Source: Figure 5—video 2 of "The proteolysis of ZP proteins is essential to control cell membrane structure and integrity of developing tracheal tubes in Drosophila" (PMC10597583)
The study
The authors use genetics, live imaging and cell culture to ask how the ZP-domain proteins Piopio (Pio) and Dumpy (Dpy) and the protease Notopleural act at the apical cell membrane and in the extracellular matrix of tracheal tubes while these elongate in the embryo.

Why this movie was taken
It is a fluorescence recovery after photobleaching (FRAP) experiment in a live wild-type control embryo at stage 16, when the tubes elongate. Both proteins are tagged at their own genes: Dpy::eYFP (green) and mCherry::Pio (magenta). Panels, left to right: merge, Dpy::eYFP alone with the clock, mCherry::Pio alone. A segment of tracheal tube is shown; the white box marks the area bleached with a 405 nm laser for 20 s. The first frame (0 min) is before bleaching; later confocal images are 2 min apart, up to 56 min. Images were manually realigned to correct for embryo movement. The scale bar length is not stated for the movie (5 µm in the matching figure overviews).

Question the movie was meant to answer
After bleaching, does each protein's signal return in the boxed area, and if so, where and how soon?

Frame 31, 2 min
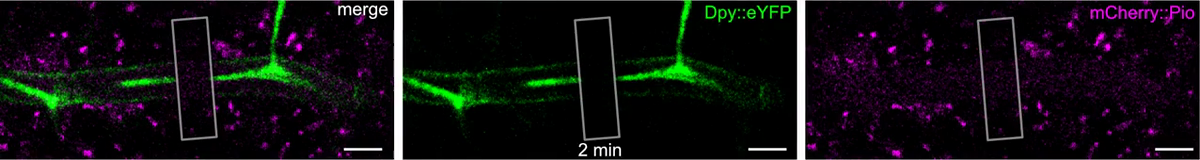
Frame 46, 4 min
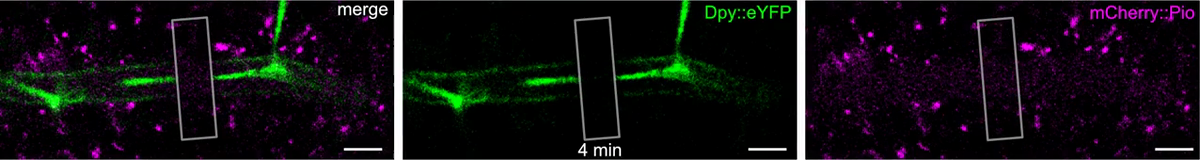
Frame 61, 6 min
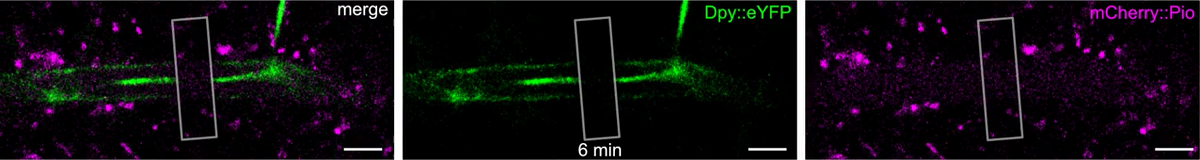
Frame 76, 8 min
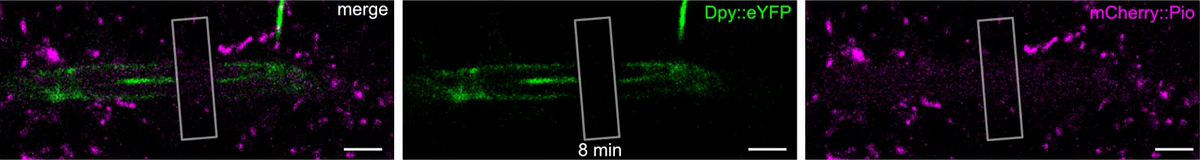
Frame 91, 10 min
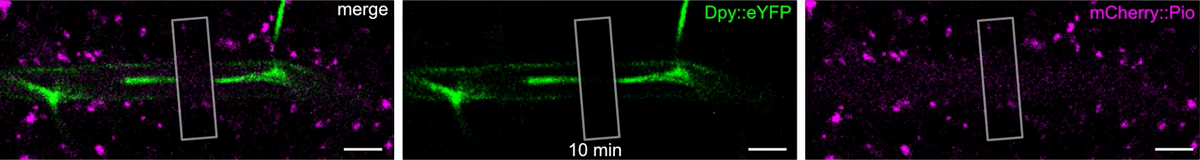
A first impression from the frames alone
Luminal Piopio haze is continuous through the box from the first post-bleach image, while Dumpy in the same lumen is not replaced for 56 min. Seen: the Piopio haze crosses the boxed lumen without a step from the first post-bleach image. Boxed Piopio puncta are erased, and the Dumpy core stops sharply at both borders to the end. The haze fills the lumen width rather than following the core. Inference: at stage 16 much luminal Piopio is soluble or loosely held, not stably built into the Dumpy cable, although the two are thought to be matrix partners. Release of Piopio from the membrane would be one way to make such a pool. The haze seems to equalise within the bleach and imaging delay, so this movie gives no recovery rate and cannot show secretion. Autofluorescence, incomplete bleaching or reversible mCherry dark states remain alternatives.

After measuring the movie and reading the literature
Loose Piopio refills bleached tube; Dumpy does not
In one living fly embryo, the faint Piopio signal inside a bleached stretch of airway dimmed and was back to its neighbours' level within two minutes, well before the Piopio dots in the cells beneath, while the Dumpy cable in the same space was not replaced in 56 minutes.

Piopio and Dumpy are thought to be partners in the matrix of the fly airway. The first reader saw that a faint Piopio haze crosses the bleached lumen while the Dumpy cable stays cut, and inferred a loosely held Piopio pool.

What cannot be tested comes first. There is one wild-type embryo, one image before the bleach, and one after it before 2 min. There is no untagged or fixed embryo, and no raw data here. The mechanism is therefore inference.

The contrast is real, but a detail is wrong. With puncta masked, boxed haze falls from 16.6 to 12.0 in the first post-bleach image and is 16.8 at 2 min. Relative to distant lumen, the post-bleach value is below all 26 later ones. There is no sharp border: box and near flank are not distinguishable then (z=-1.4). Boxed cells fall from 22.6 to 5.4, are 5.8 at 2 min and 6.0 at 8 min, and return only partly and unevenly. Dumpy never exceeds 1.5 of its initial 40 in 27 post-bleach images. The haze fills the lumen and ignores the Dumpy core.

I infer a mobile Piopio pool. It returns while the cells beneath are nearly dark, and at 55-100 px from the box centre the haze dims more than Dumpy (0.59 v 0.87). Closer in, Dumpy dims as much, so bleach spill explains that zone. Two results go against simple exchange along the tube. The haze of the whole view fell to about 65% and was back to about 95% at 2 min, whereas exchange within the view would only spread the loss. A diffusion model also under-predicts the return. Supply from outside the view, secretion by neighbouring cells, mCherry dark states or refocusing may contribute. The Np mutant movie has hardly any haze, which argues against autofluorescence, but for that reason it barely tests recovery. Stained embryos also show Piopio on the chitin cable, so not all of it need be loose.

The paper already reports this. Its video legend gives luminal recovery by 2 min and steady return of cell foci; its main text gives cells at 2 min and lumen at 6 min. The pixels support the legend. Its curve pools lumen and cells, and Figs 5, 6, 9 and Fig. 5 supplement 1 do not separate them. A mobile luminal and a stable membrane pool are known for the worm ZP protein LET-653.

What is left is small: measuring the compartments apart, noting the inconsistency, and an untested suggestion about the route. Re-plotting the four raw stacks by compartment, with FLIP and fixed controls, would settle it.

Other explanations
Probabilities are for the main cause of the fast return; lateral exchange has 0.5.
1. Secretion or shedding, including from unbleached neighbouring cells (0.2). For: whole-view haze is restored; the authors emphasise secretion. Against: boxed cells near floor at 2 min; no edge-first refilling, though the test is weak.
2. Reversible mCherry dark state (0.12). For: would restore whole-view haze; photoswitching is a known FRAP artefact (does not address mCherry). Against: boxed puncta with the same tag stay dark to 8 min; their chemical environment differs.
3. Focus or realignment change in the first post image (0.12). For: haze and flank Dumpy both drop, and whole-view haze returns; images were manually matched in z. Against: lumen at 100-130 px hardly changes (0.93±0.10), flank cells only 18.5 to 16.4.
4. Autofluorescence or background, or haze never bleached (0.06). For: no untagged embryo; post-bleach residual about half. Against: it dims and returns, is luminal, and is nearly absent in the Np movie at similar tissue brightness.

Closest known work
PMC10597583 (source, opened; nearest): same result. Left as new: compartments measured separately, the text/legend conflict, and the untested lateral route.
PMC4970718 (opened): C. elegans ZP protein LET-653 by FRAP has a mobile central luminal pool and a stable ZP-dependent membrane pool. Same kind; different protein, and one protein forms both pools.
PMC7544507 (opened): cites that LET-653 FRAP; no Pio in the passage.
PMC6331135 (opened): Np cleaves Pio in its ZP domain in vitro and is needed for Dumpy degradation; no Pio FRAP found.
PMC4169462 (opened): photoswitching artefacts in FRAP.
PMC11338227 (abstract opening only): Dusky-like arranges Dumpy and Piopio; not opened.
Dong et al. 2014: cited by the source for negligible Dumpy exchange; not read.

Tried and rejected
- Reader's claim that haze equalises before the first image: rejected, its ratio is lowest there.
- Unmasked dip against 82 null values, 56 of them windows shifted 80 px along the tube: 6 of 82 were as low. The dip is convincing only over time at one place with puncta masked.
- Box/near-flank ratio as a dip test: not significant, z=-1.4.
- Near-flank dimming as evidence of mobility: rejected, Dumpy dims as much at 22-55 px.
- Mass balance within the view: came out against simple local exchange.
- Edge-v-centre test for wall secretion: uninformative.
- Diffusion coefficient: not claimed; bar length, delay and spill unknown, and the model under-predicts the return.
- Np movie as a recovery control: weak, almost no haze to bleach.

